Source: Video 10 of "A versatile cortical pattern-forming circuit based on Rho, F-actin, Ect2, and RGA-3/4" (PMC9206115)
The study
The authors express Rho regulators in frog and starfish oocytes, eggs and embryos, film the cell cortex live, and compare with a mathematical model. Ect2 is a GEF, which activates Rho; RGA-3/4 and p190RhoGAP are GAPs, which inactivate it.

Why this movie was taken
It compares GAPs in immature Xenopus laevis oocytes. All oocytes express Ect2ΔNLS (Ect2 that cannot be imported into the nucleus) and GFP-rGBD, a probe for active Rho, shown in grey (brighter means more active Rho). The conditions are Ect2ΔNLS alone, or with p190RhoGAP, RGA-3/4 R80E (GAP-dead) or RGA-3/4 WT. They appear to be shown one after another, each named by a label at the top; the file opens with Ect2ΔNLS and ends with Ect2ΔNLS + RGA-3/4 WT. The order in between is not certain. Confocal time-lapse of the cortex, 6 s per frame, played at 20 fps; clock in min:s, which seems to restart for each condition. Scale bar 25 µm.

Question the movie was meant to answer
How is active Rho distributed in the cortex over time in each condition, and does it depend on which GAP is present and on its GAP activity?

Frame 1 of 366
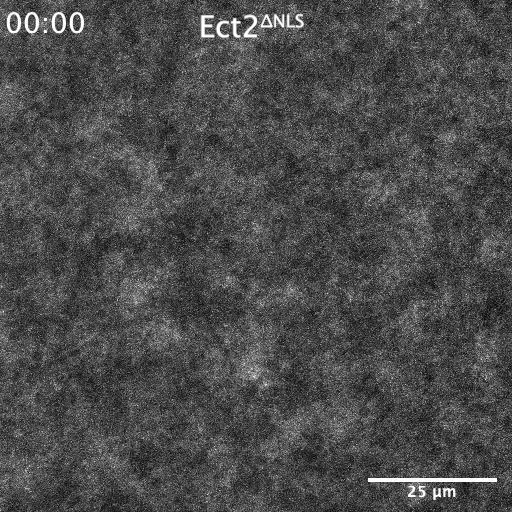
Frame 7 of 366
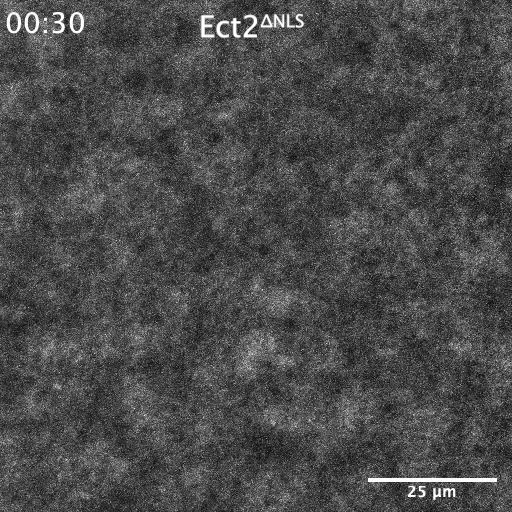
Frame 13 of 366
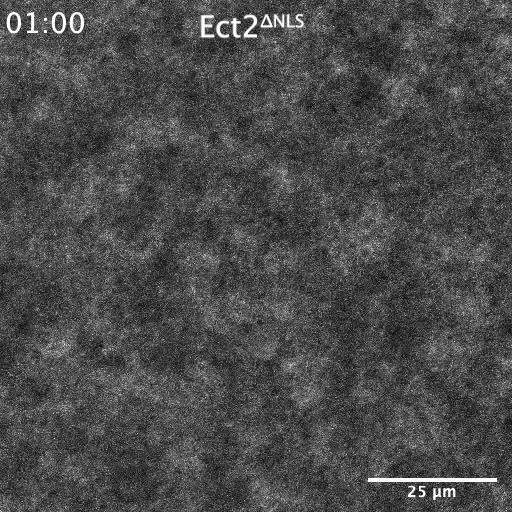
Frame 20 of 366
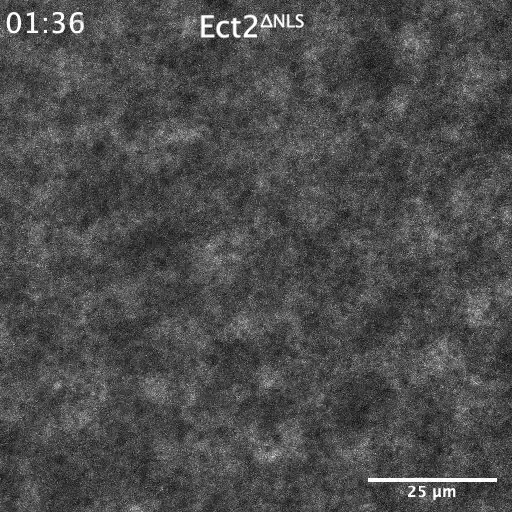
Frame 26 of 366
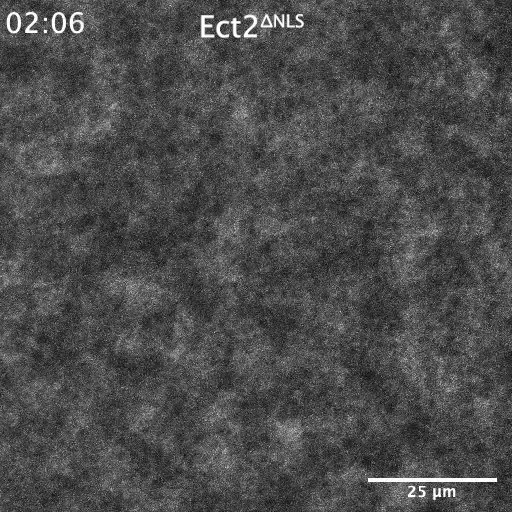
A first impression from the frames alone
The weak activity with Ect2ΔNLS alone beats at nearly the same rhythm as the strong RGA-3/4 waves. Seen: with Ect2ΔNLS alone, weak GFP-rGBD patches fade in under a minute, leave below-average cortex about a minute later and tend to return after about two minutes (roughly 125-135 s in the notes). The strong waves return about every 115 s. Known from other work: Rho autoactivation and Rho-induced actin with RGA-3/4 can form an excitable loop. Inference: active RGA-3/4 may raise the gain of a slow loop that endogenous inhibitors already run, with the clock set by something shared such as actin turnover or Rho reloading. The background treats the patterning as a matter of which GAP is added and does not explain why amplitude changes so much while the period barely does.

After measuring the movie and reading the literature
Weak Rho flickers keep roughly the waves' rhythm
In two frog oocytes given only the Rho activator Ect2, faint patches of Rho activity came back about every one and a half to two minutes, nearly as often as the strong waves in the two oocytes also given the inhibitor RGA-3/4, but the paper's measurements of many cells show the rhythm does quicken as the inhibitor dose rises.

First, what came out against the idea: in the authors' 83-oocyte dose series the Rho period falls from about 200 s without RGA-3/4 to about 78 s at the highest dose (Fig S4A'), and starfish oocytes shorten too (Video 3). The reader named this as the refuting result. The causal tests, removing actin or endogenous RGA-3/4 from Ect2-only oocytes, cannot be run on these movies.

What is seen holds. In Video 10 the faint patches of the Ect2-only oocyte dip below average after about a minute and partly return at 125 s; the RGA-3/4 WT waves return at 115 s (at 5.0 s per file frame). Quadrants, halves and bootstraps agree. The two periods are close but not equal: 125 s [122-130] against 115 s [114-116]. The weak rhythm loses coherence after about one cycle; the strong one lasts the whole recording. Shuffled recordings seldom reach the weak recurrence (p=0.002), although an earlier shuffle had one exception. The p190 oocyte is inconclusive and the R80E oocyte shows none, even allowing for its short clip.

Video 8 repeats it: 87 s in the active patch of an Ect2-only oocyte, 92 s with RGA-3/4, nothing in probe-only, RGA-only or quiet cortex. That makes 2 of 2 Ect2-only examples. But these are unpaired, and the two Ect2-only cells differ from each other more than from their partners, so the match may be coincidence. Only 27% of such oocytes wave at all, and most zero-dose cells were scored as non-propagating flickers (Fig 8F).

The likeliest reading is a weak inhibitory loop already present with Ect2, which RGA-3/4 strengthens. This is essentially the authors' view: their equations keep actin-dependent inhibition at zero RGA-3/4. With their parameters I find a slightly damped oscillation there, and a noisy simulation gives weak ringing near 119 s that becomes more regular and quicker (89 s) as RGA-3/4 rises. The match is incomplete: at higher noise the zero-dose ringing vanishes, and the simulated amplitude does not drop as the real one does. Mechanism stays inferred.

One small loose end: both Ect2-only movie cells are faster than all ten zero-dose points plotted. Noise-dominated cells could inflate that mean, but my own test of this depends on the peak rule.

Overall: a real, modest observation, mostly already plotted; the fixed-clock inference is not upheld.

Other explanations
(1) Clock independent of RGA-3/4 (actin turnover or Rho reloading), RGA-3/4 only raises gain. For: 2 of 2 movie pairs within about 10%. Against: 83 frog oocytes in the dose series show a roughly 2.5-fold period change. About 10%.
(2) The closeness of the two periods is coincidence between unpaired example cells, selected from the minority of Ect2-alone oocytes that wave (27% of 36, Fig S3D). The two Ect2-alone cells differ from each other (125 vs 87 s) more than from their WT partners. About 50% as a contributor; compatible with the best explanation.
(3) Noise, detrending, bleaching or frame-blending artefact. Against: controls, quadrants, halves, shuffles; blending repeats every 6 frames (30 s). Under 5%.
(4) Whole-cortex or focus rhythm. Against: global mean removed; quiet cortex of the same Video 8 oocyte lacks it. Under 5%.

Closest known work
PMC9206115 (source, opened) is nearest: same conditions, amplitude and period against RGA-3/4 dose, and modelled weak pre-wave pulses. What is left as new: only that in 2 example Ect2-alone oocytes the weak rhythm is measurable and within about 10% of the WT example's, and faster than the plotted zero-dose cells.
PMC4905281 (opened, passages): Rho autoactivation plus F-actin inhibition as an excitable loop graded by Ect2; no RGA-3/4 dose or period comparison there.
PMC10918254 (opened, passages): frog embryo low-amplitude Rho waves with modest period changes; embryos, not oocytes.
PMC12324453 (opened by keyword; only references matched): nothing on this comparison found.
PMC8484676, PMC10659369 (abstracts only): starfish wave-domain model; Drosophila GAP/GEF transitions.

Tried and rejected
6 s per frame (clock gives 5.0 s). Noise or detrending artefact. Low-signal bias of the lag (WT at 5% still 115 s). Too-short R80E clip as the reason for no peak (57-frame Ect2 windows still show it). p190 rhythm (inconclusive, p=0.04-0.11). Rhythm without Ect2 (absent in 2 of 2). Dose-invariant period (Figs S4A', S1F). Model as a full match: it reproduces weak ringing only at the lower noise level and not the amplitude ratio; the linear script stopped at Ect2 = 1.5 after the relevant cases printed.

